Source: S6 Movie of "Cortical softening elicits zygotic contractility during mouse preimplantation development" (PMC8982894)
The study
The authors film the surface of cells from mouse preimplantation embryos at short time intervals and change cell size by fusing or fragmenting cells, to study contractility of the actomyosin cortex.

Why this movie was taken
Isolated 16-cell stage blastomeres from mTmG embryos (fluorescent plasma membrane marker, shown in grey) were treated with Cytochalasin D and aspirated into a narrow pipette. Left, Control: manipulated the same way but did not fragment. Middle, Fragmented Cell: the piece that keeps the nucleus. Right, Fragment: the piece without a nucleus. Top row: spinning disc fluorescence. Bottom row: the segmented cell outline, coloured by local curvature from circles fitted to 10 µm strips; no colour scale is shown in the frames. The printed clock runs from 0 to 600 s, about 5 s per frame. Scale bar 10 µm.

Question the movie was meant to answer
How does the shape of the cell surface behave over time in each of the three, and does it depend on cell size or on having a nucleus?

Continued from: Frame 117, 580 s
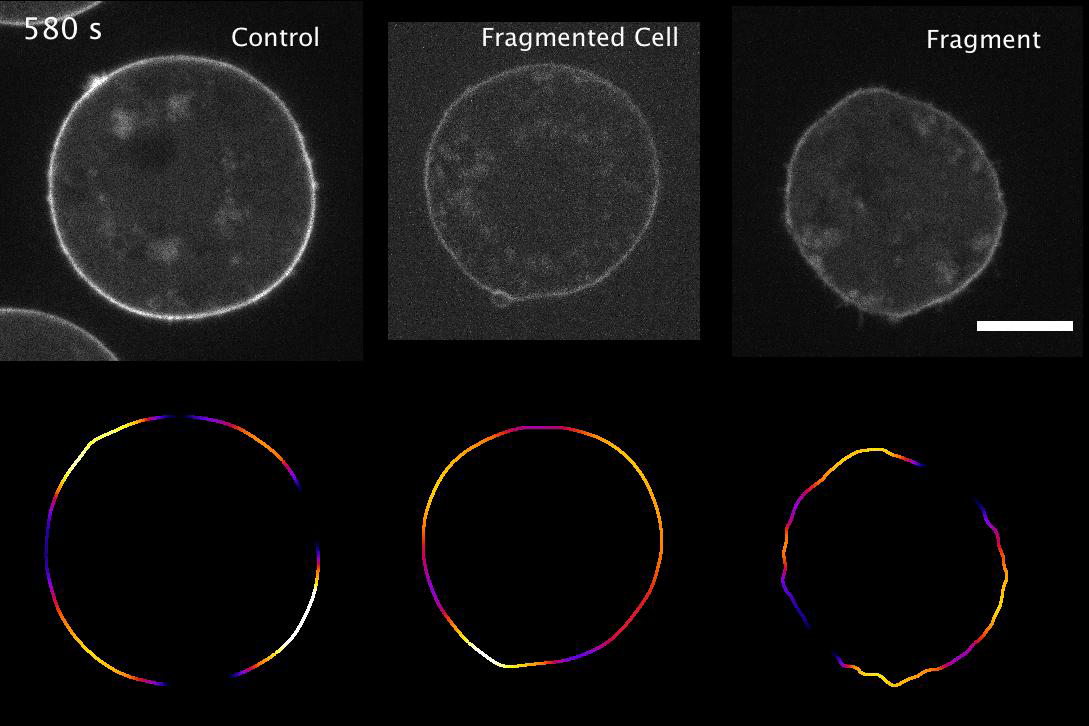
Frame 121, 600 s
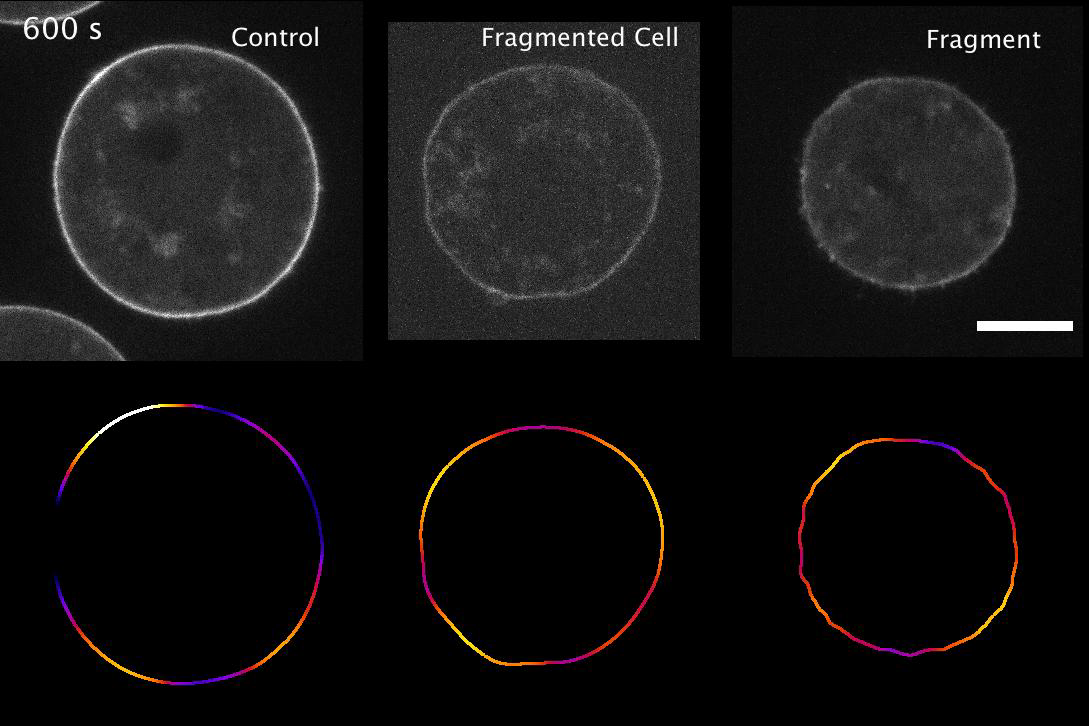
The Control cortex ends the movie squeezing from opposite flanks. Left-flank flattening deepens from 590 s almost in place. Right-flank flattening persists throughout and broadens as it weakens, so my cautious reading at 580 s can give way to a probable contraction. The underside and lower-right bend relax, while the cell narrows only slightly, by about 0.2 µm, and lengthens by about 1 µm. The upper-left bend stays sharp at 600 s with the protrusion gone, so pressure probably bulges softer cortex there, and the bend is not just an artefact.

The anucleate Fragment releases its lower-left contraction by 590 s, and its upper-right flattening shrinks toward the top, leaving it nearly round. Its section also shrinks by about 2 µm in height while drifting about 2.5 µm and turning roughly 10°, so rolling or focal change may exaggerate this.

The nucleated Fragmented Cell stays fairly quiet as the bend at its fading bleb softens. All three bodies repeatedly contract and relax, so neither a nucleus nor full size appears necessary, though one example each cannot establish equal periods.

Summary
A thin actomyosin cortex under the membrane of each body probably pulls hardest where the outline flattens, as in starfish oocytes, where a travelling myosin II band flattens the surface (PMC5636809), while cytoplasmic pressure bulges the softer cortex between. Actin and myosin are not labelled here, so tension is inferred from shape. All three bodies alternate between deformed and rounder states over tens of seconds. The nucleated Fragmented Cell bends sharply by 25-30 s and rounds up by 55-85 s. The same bend re-forms by 110 s, then slides about 6 µm around the cell by 170 s while internal membranes stay nearly in place. Its lower-left flank contracts again from 200 s, 320 s and 495 s. The Control forms three-sided shapes near 185, 285 and 340 s and squeezes from opposite flanks at 405-420 s and 600 s. The anucleate Fragment rests near 210 s, contracts by 230 s, and flattens its upper-right flank near 420, 485 and 560 s. Some contractions travel, but others stay in place or jump, with no fixed direction.

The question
The movie answers this partly. Each surface repeatedly flattens, bends and relaxes. The Control's curvature has a favoured period near 100 s and the Fragmented Cell's is slower and broader, about 95-150 s; the Fragment recontracts every one to two minutes without a clear single period. The Fragment shows that repetition needs no nucleus: it is lopsided at 285 and 405 s, strongly flattened at 560 s and nearly round at 600 s. Diameters of about 28, 24 and 22 µm, roughly a twofold volume range if spherical, show no loss of activity with size: peak elongation is about 5%, 8% and 15%, largest in the smallest body. Clear travel is best seen in the Fragmented Cell at 115-170 s and the Control at 385-405 s. Equal periods cannot be shown: there is one example each, ten minutes hold only a few cycles, the Control rolls by up to about 20°, and Fragment drift or rolling may mimic some changes.

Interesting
1. The nucleated Fragmented Cell repeatedly contracts its lower-left flank, near a bleb that persists for most of the movie. The bleb might mark a fragmentation scar that biases nearby cortex. Confidence in the recurrence is high, in the link low. Testing: film scission, then compare myosin and RhoA reporters there with cortex elsewhere, and ablate the bleb.

2. The Control squeezes from opposite flanks as two flattenings circle the cell in the same rotational sense (385-405 s) while its interior barely turns. One rotating or three-dimensional wave could cross the section twice, or separate contractile regions could be coupled through cytoplasmic pressure. Opposite-sense travel at 185-210 s shows that the shared sense is not a rule. Confidence is moderate in the pattern, low in the cause. Testing: fast volumetric imaging, and local optogenetic RhoA activation while watching the opposite side.

3. The Fragment's surface carries fine irregularities and thin projections, rougher than the Control's. Fragmentation may leave excess membrane or redistribute microvilli, or the piece may come from microvillus-rich apical cortex. Confidence is moderate that it differs here, low in why. Testing: label ezrin and apical markers, and measure membrane tension in several fragments.

